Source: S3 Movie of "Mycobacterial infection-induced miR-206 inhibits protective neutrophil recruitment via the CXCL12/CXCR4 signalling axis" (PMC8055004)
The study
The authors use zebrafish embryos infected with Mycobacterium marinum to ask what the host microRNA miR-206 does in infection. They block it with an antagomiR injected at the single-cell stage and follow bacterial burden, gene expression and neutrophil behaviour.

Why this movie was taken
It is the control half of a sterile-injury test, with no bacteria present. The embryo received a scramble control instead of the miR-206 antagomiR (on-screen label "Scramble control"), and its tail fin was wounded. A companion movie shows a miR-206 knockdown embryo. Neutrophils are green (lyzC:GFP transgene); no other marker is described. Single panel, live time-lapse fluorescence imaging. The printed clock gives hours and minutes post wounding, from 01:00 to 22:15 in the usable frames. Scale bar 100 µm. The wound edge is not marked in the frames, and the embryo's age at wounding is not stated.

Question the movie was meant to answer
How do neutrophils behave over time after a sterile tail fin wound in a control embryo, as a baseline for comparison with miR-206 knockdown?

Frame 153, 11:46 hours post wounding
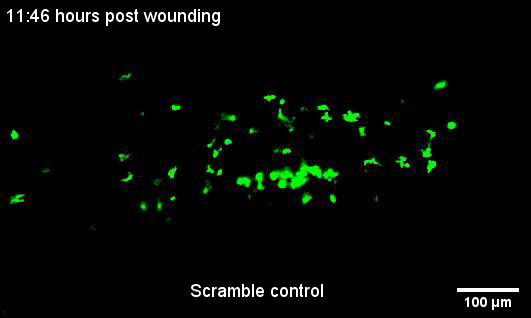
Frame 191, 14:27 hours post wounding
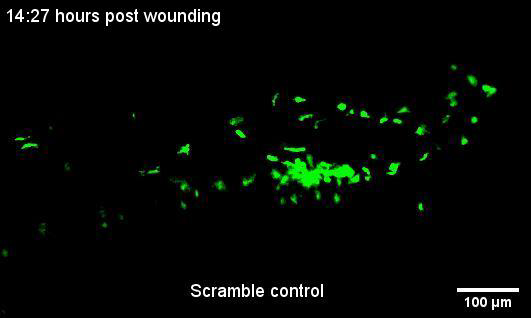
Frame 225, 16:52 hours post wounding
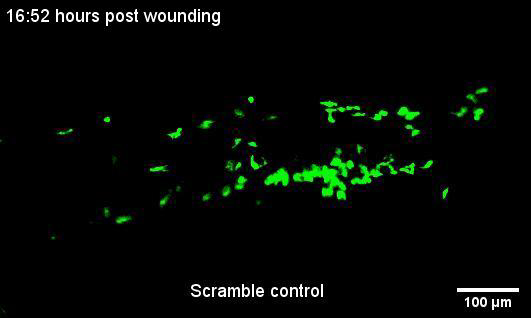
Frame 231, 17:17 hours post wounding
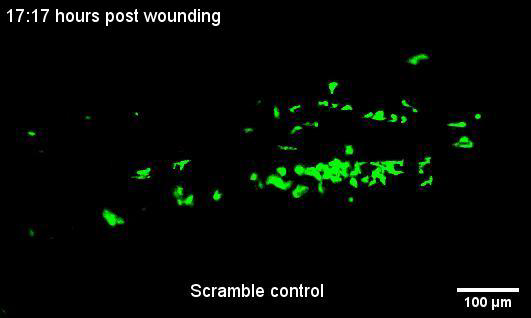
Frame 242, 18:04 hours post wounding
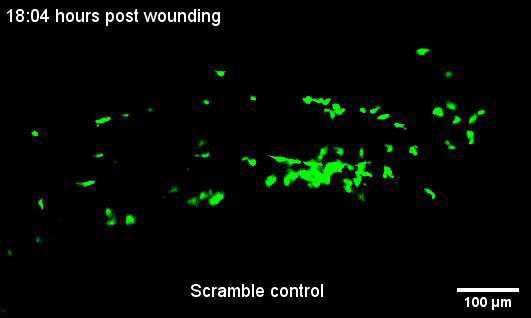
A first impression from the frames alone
A neutrophil aggregate stays at one tissue site for nearly thirteen hours while the presumed wound stays thinly occupied. Seen: neutrophils gather here from 09:30, keep roughly the same distance from the far end as the tail drifts, and are still massed at 22:15. The site becomes the largest accumulation in the tail. Known: sterile wound swarms in larvae usually last a few hours at most, and Cxcl12-Cxcr4 signalling retains neutrophils in the caudal hematopoietic tissue. Inference: a retention niche at the tail end of the hematopoietic tissue, or of its vessels, explains a fixed, axis-parallel, leaky aggregate better than a swarm. A second, unmarked injury or persistent debris remains possible. If it is a niche, counting all tail neutrophils would mix wound inflammation with normal hematopoiesis in the control-versus-knockdown comparison.

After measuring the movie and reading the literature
Neutrophils pile up away from the wound
In one control zebrafish with a cut tail, neutrophils massed along a stretch of the lower tail about a quarter of a millimetre from the tail end and stayed there for nearly 13 hours, most likely because that stretch belongs to the fish's blood-forming tissue, although no marker shows this.

What cannot be tested comes first: no vessel marker, brightfield, unwounded sibling or drug treatment is available, so neither the tissue nor the cause of this aggregate is shown. One direct check, whether it lies on the extrapolated line of ventral neutrophils from the body, missed by 21-40 µm.

The observation itself is firm for this one fish. From about 09:30 after wounding, neutrophils mass in the ventral tail, and the brightest spot lies 180-330 µm from the tail end in 180 of 181 frames. It keeps its distance, 249 ± 11 µm, while the tail drifts. From 11:30 on, the wider band holds 38-46% of green area. The last 80 µm falls from 39% to 10-15% of area, but its own area roughly triples, so 'thinly occupied' is only relative. Shapes rearrange in every frame, as they do at other crowded sites, so turnover does not separate a niche from a swarm.

The first reader missed an earlier chapter. In 57 of 61 frames between 04:28 and about 08:43 the hotspot is a different cluster, 300-400 µm from the tail end between the dorsal and ventral lines. It fades as the ventral mass grows. It may mark an unrecorded lesion; cells cannot be followed from one site to the other.

The wounded knockdown fish also shifts its hotspot to the ventral line at about 9 h, from the tail end, but its late peak is 2.3 times the line's median against 7.1 here. An infected fish with no tail wound keeps a ventral line too, with its mass at the other end. The compact mass itself repeats in none of three movies.

Blood-forming tissue of the tail remains the likeliest setting (about 55%). Tail transection is known to empty it of neutrophils at 6-24 h, with refilling by 48 h (PMC7604347). Two measurements cut against simple refilling: the mass forms inside that depletion window, and the body-side line fills after it, from 284 px at frames 151-200 to 640 at 251-301. Settling of departing wound cells and a second lesion stay open. A swarm is less likely: published persistent ones averaged about two hours, within short recordings.

The source paper does not report the aggregate; Fig 3E plots only total area. If its 1000 x 500 µm infection box was also used for wounds, these cells were counted as wound neutrophils, which is a caution and not a demonstrated error. This is a modest new case of known biology.

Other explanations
1. Second, unmarked injury or debris near the band (about 20%). For: the earlier cross-tail cluster about 345 µm from the end looks like a local lesion; the mass is much more focal than in S4 and off the extrapolated line. Against: it is about 100 µm from the earlier cluster; S4 also shifts to the ventral line. No brightfield to test it.
2. Cells leaving the wound or early cluster and settling ventrally, not the CHT's own cells (about 12%). For: the early cluster falls as the band rises; in 2 of 2 wounded fish a dense early site gives way to the ventral line; the body-side line fills later. Against: no cell can be followed between sites at about 4-minute intervals.
3. Long-lived LTB4-type swarm (about 8%). For: dense, confluent, forms over 1-2 h. Against: persistent swarms at larval fin wounds averaged 2.17 h, although imaging there lasted only 5-6 h (PMC8298094); this mass lasts nearly 13 h along the body axis. Turnover does not separate the two.
4. Imaging or development: rising reporter, new cells, focus (about 5% as main cause). For: total area rises about eightfold. Against: isolated cells change little in brightness or size, and the band's share of area rises.

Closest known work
Nearest: PMC7604347 (opened, passages). Same injury and tissue: CHT depleted of neutrophils 6-24 h, replenished by 48 h. Left as new: one focal ventral mass already present at 9-22 h in one fish.
PMC6684839 (opened, passages): Cxcr4/Cxcl12 retains neutrophils at the wound; cites Paredes-Zúñiga 2017 (searched, not found, not read) for CHT retention. Mechanism only.
PMC8298094 (opened, passages): persistent fin-wound swarms, mean 2.17 h; dense like this, but at the wound and shorter.
PMC10427629 (opened, passages): CHT neutrophils recruited to tail wounds, followed 3 h.
PMC3413999, PMC4661044 (openings only): neutrophils migrating away from tail wounds.

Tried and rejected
Stuck or duplicated frames: rejected. Drift making the site look fixed: rejected. One cluster simply sliding from 350 to 250 µm: not supported, the early site fades in place while the ventral site appears separately; cell exchange not excluded. Gain or focus as sole cause: not supported. Threshold choice: the late peak bin is the same at 40, 60 and 100. Correlation as a test of niche against swarm: fails, because the dorsal line, early cluster and S4 wound rearrange similarly. Collinearity with the body-side line: tested and came out 21-40 µm off. Residence time: not measurable at this interval.

